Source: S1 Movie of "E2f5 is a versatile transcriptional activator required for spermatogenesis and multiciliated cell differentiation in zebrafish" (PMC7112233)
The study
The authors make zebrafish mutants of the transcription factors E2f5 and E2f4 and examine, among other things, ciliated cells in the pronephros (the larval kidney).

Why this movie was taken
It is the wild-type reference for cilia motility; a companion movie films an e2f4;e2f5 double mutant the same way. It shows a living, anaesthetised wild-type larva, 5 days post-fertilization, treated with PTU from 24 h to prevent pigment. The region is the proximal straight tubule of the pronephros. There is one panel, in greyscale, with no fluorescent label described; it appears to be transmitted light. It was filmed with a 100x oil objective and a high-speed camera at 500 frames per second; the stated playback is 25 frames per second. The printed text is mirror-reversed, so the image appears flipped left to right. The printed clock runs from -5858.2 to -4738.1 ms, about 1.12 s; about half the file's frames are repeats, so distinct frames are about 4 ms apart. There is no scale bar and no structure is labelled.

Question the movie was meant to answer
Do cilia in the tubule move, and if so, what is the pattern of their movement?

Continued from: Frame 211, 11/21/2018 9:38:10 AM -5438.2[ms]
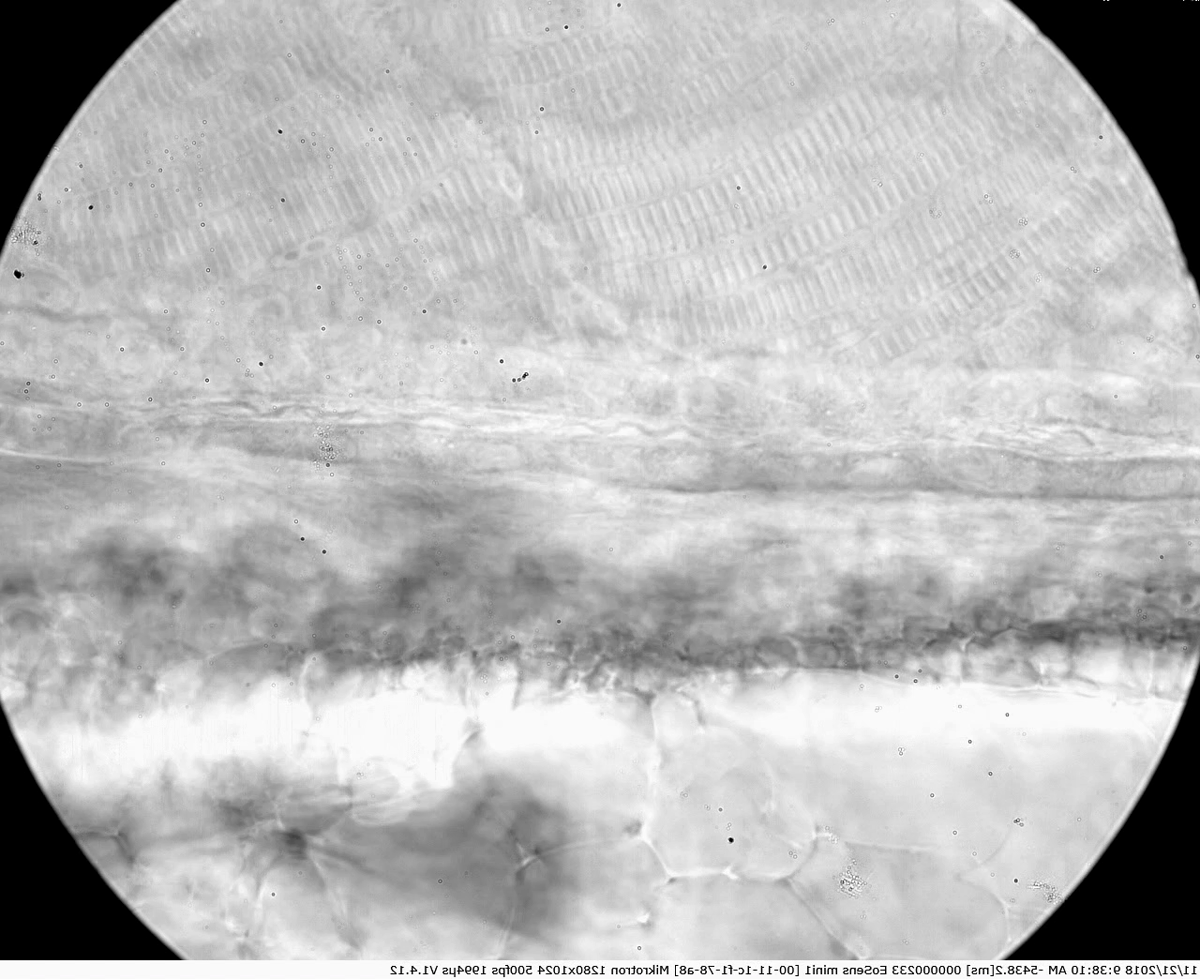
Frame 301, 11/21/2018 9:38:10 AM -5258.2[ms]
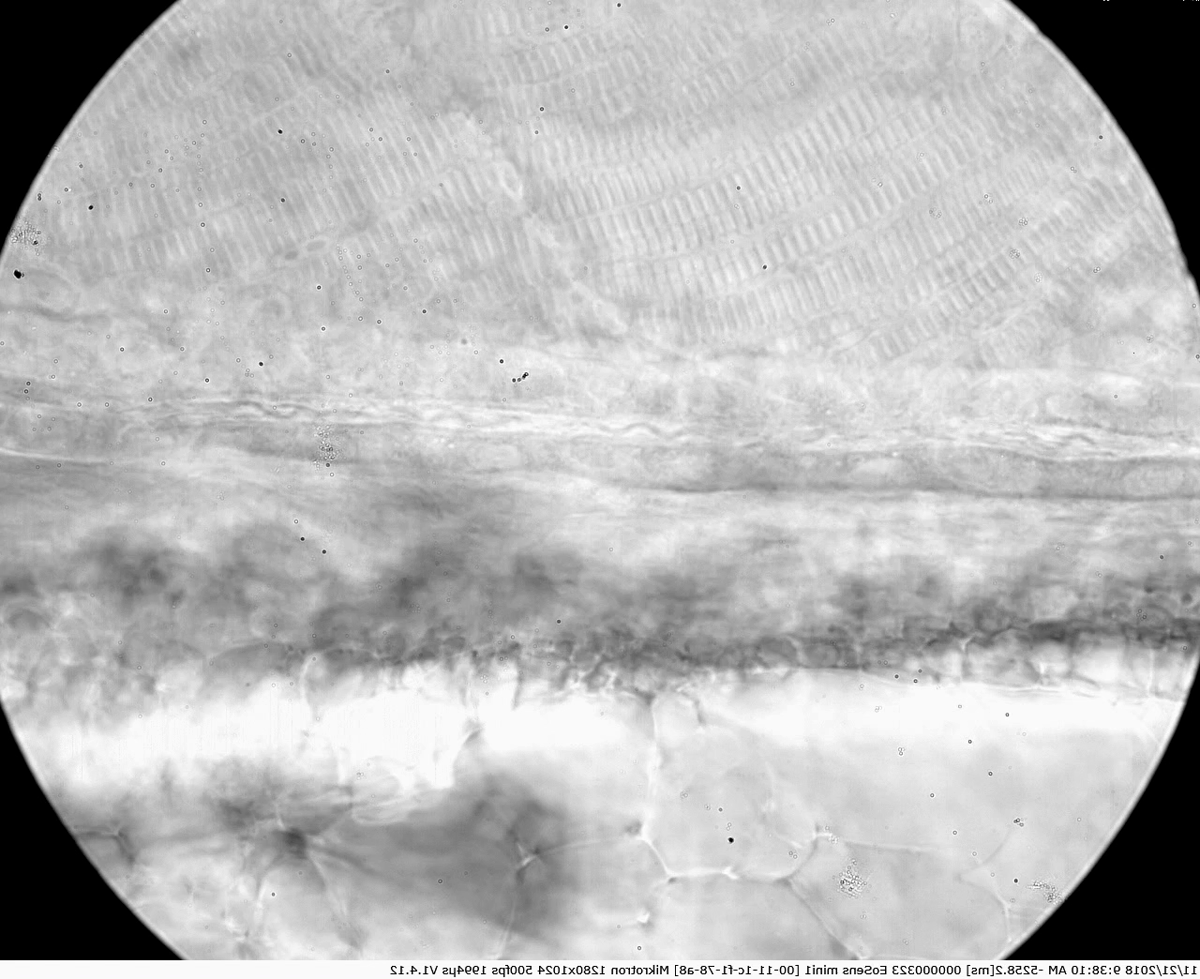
The cilia are still beating after another 180 ms, and the tubule is in the same state as before: the active stretches are the same, the lumen is no wider, and the epithelium and sarcomere striations have not moved. The midway line shows its train of bends at a different point in the cycle, and the far-stretch strands overlap in a different arrangement; these are phases of the stroke rather than a new behaviour.

The midway pattern continues to repeat every 22 ms, about 45 Hz, and the far-stretch shapes come closest to repeating after about 20 ms. The neighbouring stretches keep their own rates of about 41 and 52 Hz, so the differences between them are lasting.

The larva is anaesthetised and its muscle is still, so muscle movement is not driving these bends. Motile axonemes generally generate their own rhythm from dynein activity and mechanical feedback. Waves in so narrow a lumen would probably push or mix much of the filtrate, but no particle reveals flow.

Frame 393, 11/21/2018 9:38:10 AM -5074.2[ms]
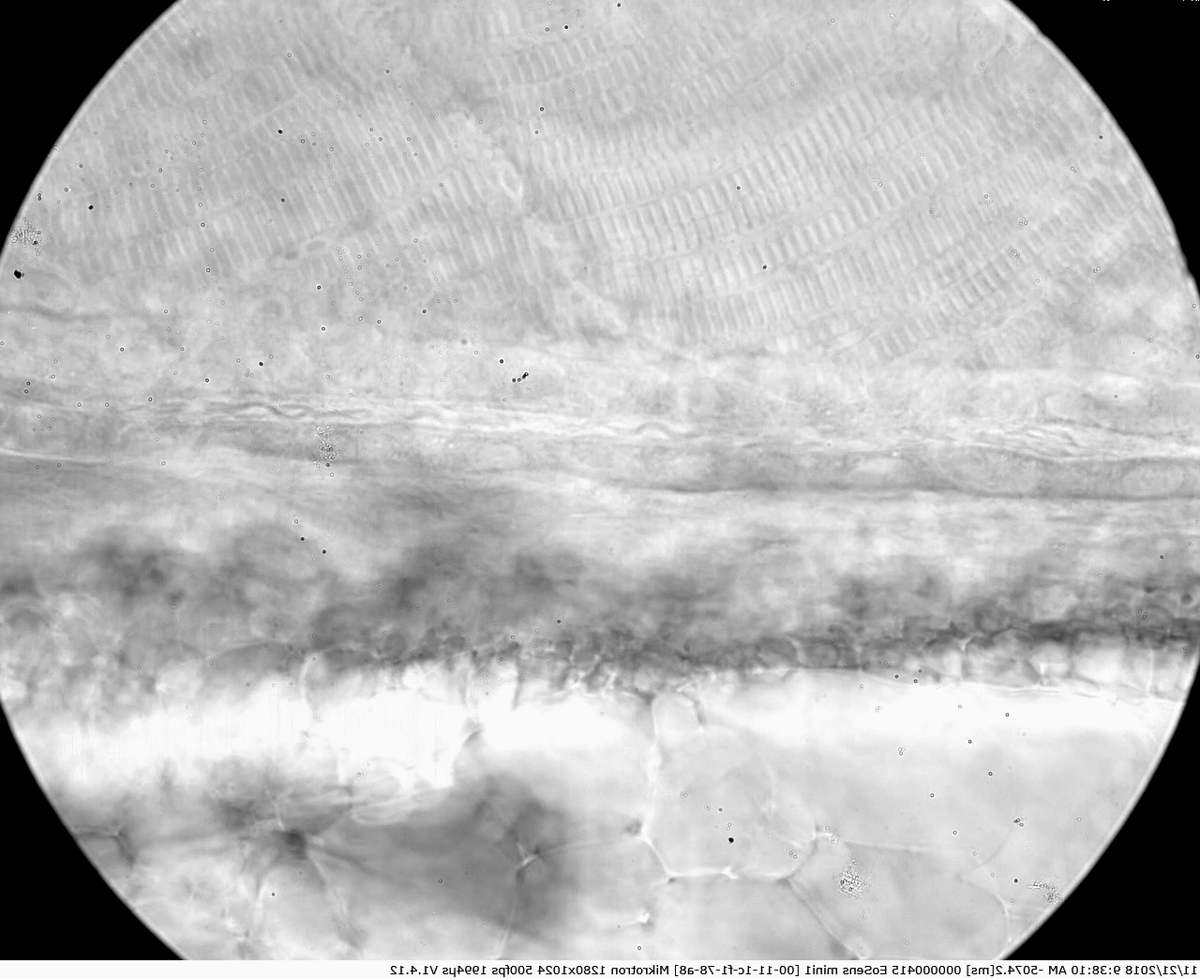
The cilia are still beating after another 184 ms, with no loss of activity. Bends persist in the near, midway and far stretches, and the epithelium, lumen width and sarcomere striations are unchanged. The midway crests keep passing every 22 ms, while the far-stretch lines bow apart and draw back into close, shallow waves without repeating exactly, as expected if two bundles there beat at different rates.

At about 45 Hz, the nearly 0.8 s filmed so far holds about 35 beats of the midway line, so this is sustained beating. The bends run along the length of the ciliary lines, always toward the far stretch, which looks more like undulation than the whip-like power and recovery stroke typical of airway cilia. Pronephric multiciliated cells are described elsewhere as beating in a corkscrew along their long axis (PMC9844391); a single focal plane would show a corkscrew as an undulation, so the two cannot be told apart here. In so narrow a lumen, travelling waves along the tube could push filtrate lengthwise. The flow and its direction remain unseen.

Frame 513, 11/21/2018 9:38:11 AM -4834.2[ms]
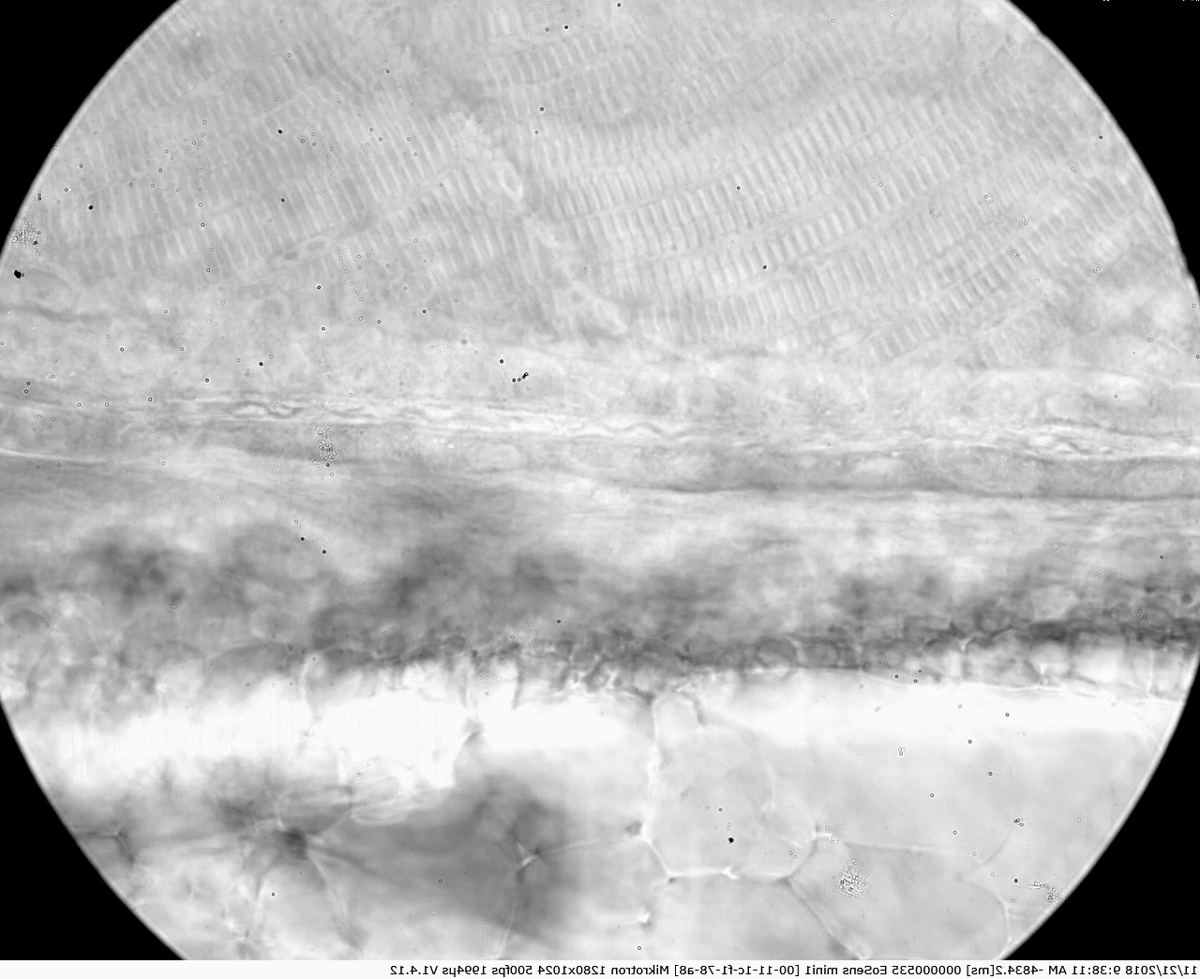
The cilia beat on in the same state after another 240 ms, which brings the record to just over one second with no pause or decline. Ciliary lines still undulate in the near, midway and far stretches, while the epithelium, lumen width and sarcomere striations hold steady. The midway crests still follow one another every 22 ms, about 45 Hz, and the bundles on either side keep to about 40 and 52 Hz.

The active stretches stay put while bends come and go within them, as expected if basal bodies anchor each bundle and dynein activity recurs along its axonemes. Separate multiciliated cells probably maintain these stretches, but their borders and basal bodies are not resolved. The lasting difference in rate means that these neighbouring stretches are not locked in phase, while the two adjoining parts of the near stretch stay in step throughout, as one bundle or two tightly coupled ones would. The movie therefore supports sustained, wave-like motility without a common beat along the tubule; it does not show net filtrate flow.

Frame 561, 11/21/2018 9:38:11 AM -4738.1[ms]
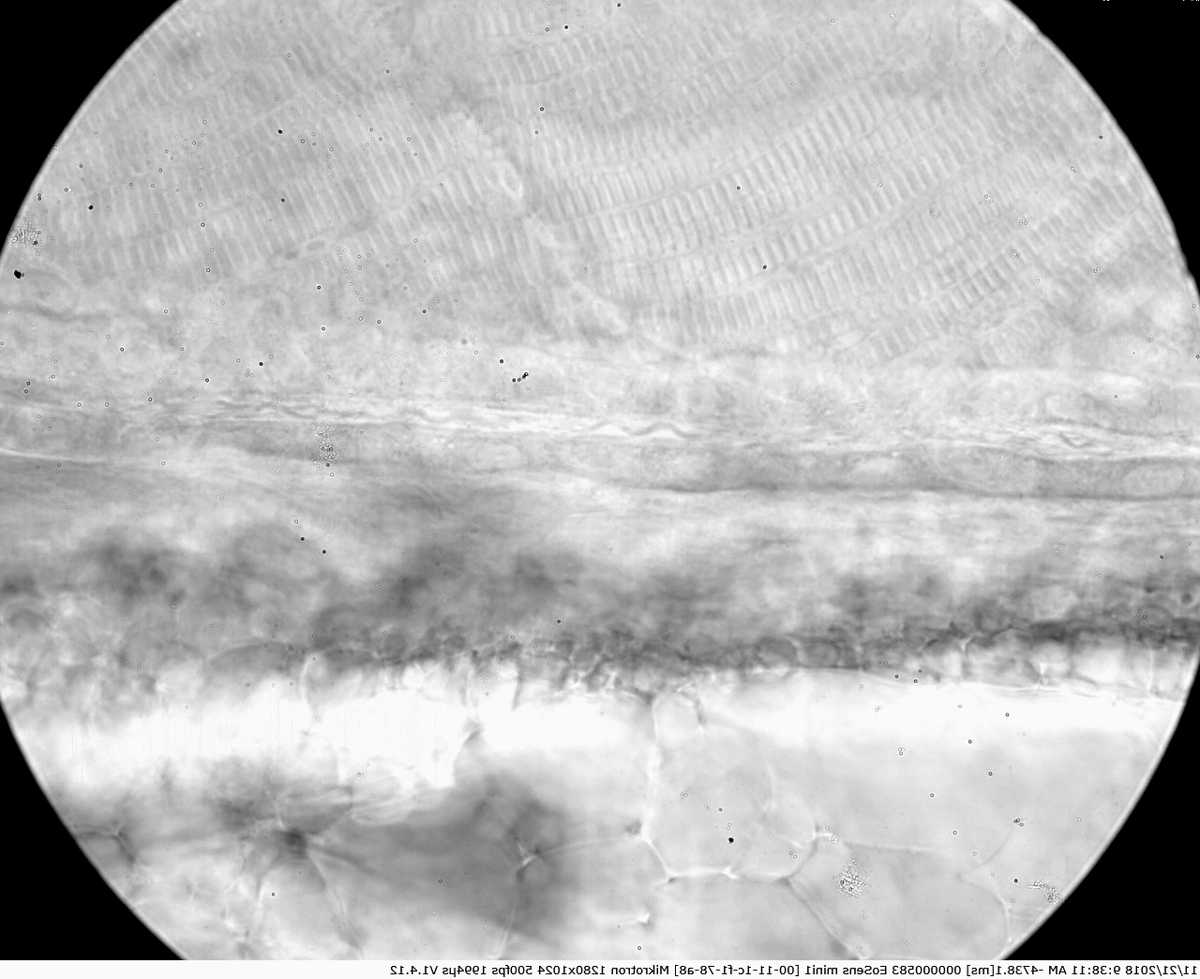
The cilia are still beating when the record ends, after another 96 ms without a pause, and the tubule's state has not changed. The midway line carries its run of smooth bends toward the far stretch, and the far-stretch strands keep shifting. The epithelium, lumen width and muscle striations stay fixed. The midway crests remain 22 ms apart, about 45 Hz. With about eleven samples per beat, this rate is not an artefact of slow sampling.

Over the full 1.12 s, the midway line makes about 50 beats, probably sustained by repeated cycles of dynein-driven sliding in firmly anchored axonemes. The wild-type pattern is therefore persistent bending at about 41 to 52 Hz, depending on the stretch, with waves that all travel the same way along a narrow, undilated lumen. Stretches with different rates cannot hold a fixed phase, so no single wave runs the whole tubule. The shared direction of the waves is well supported and suggests that the cilia point the same way, which would help move filtrate, but the flow itself is not shown.

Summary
In zebrafish generally, multiciliated and single-ciliated cells of the proximal straight tubule help move filtrate, using dynein-driven axonemal bending anchored at basal bodies. Here, ciliary lines, probably bundles, lie along a narrow, undilated lumen beneath striated trunk muscle. Bends slide along these lines from the first milliseconds; the midway pattern repeats after 22 ms and again after 44 ms, and continues to the end at 1.12 s without a pause, about 50 beats. The midway and near stretches beat at about 45 Hz. The weaker stretch between them runs at about 41 Hz, the one between midway and far at about 52 Hz, and the far stretch contains two rates, near 44 and 52 Hz. In every stretch the bends travel the same way, toward the far end, at roughly 0.4 to 0.5 µm per ms, with a wavelength of about 8 to 10 µm if a sarcomere is taken as 2 µm (PMC4814503). Muscle and tissue on either side stay fixed, so contraction, wall movement and drift do not explain the motion. The waves probably push or mix filtrate, but no flow is visible.

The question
Yes, the cilia move, and the movie answers this clearly. Comparing -5858.2 with -5842.2 ms shows displaced bends against a fixed wall and muscle; -5618.2, -5074.2 and -4738.1 ms show that activity persists. The pattern is regular, sustained waves at about 41 to 52 Hz, sampled about ten times per beat, travelling from the near stretch toward the far one. That direction holds in all five active stretches and throughout the record. The muscle segment boundary above the tubule slants toward the far end as it descends; ventral arms of fish segment boundaries generally slant tailward, so the waves probably run toward the cloaca, although head and tail are not in view. Stretches with different rates are not phase-locked, so there is no single wave along the whole tubule. Single-cilium waveform, including whether it is flat or a corkscrew as described elsewhere (PMC9844391), and fluid transport are not shown. This wild-type movie alone says nothing about E2f4 or E2f5 function.

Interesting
1. Neighbouring stretches keep distinct rates, about 41, 45 and 52 Hz, for the whole second although they share one fluid-filled lumen. Fluid coupling may be too weak to entrain bundles on separate cells, or their natural frequencies may lie too far apart. The difference is secure; its cause is a guess. Measuring rates before and after ablating one multiciliated cell, or after raising fluid viscosity, could separate these.

2. In the near stretch, the shape of the swing varies from beat to beat while the 45 Hz rhythm persists. A second, weaker rate near 60 Hz is present in part of this stretch, so two overlapping bundles probably add together. Confidence is moderate. Sparsely labelled cilia would show whether two cells contribute.

3. Far-stretch strands repeatedly part around a spindle-shaped gap, and their combined shape almost never repeats exactly. Two rates about 8 Hz apart would bring the strands in and out of step roughly every 125 ms, perhaps mixing fluid as well as pushing it. The parting and the two rates are fairly secure; their origin in different cells is uncertain, since depth overlap hides the bases. Fast volumetric imaging of fluorescent cilia with tracer beads would resolve both strands and flow.

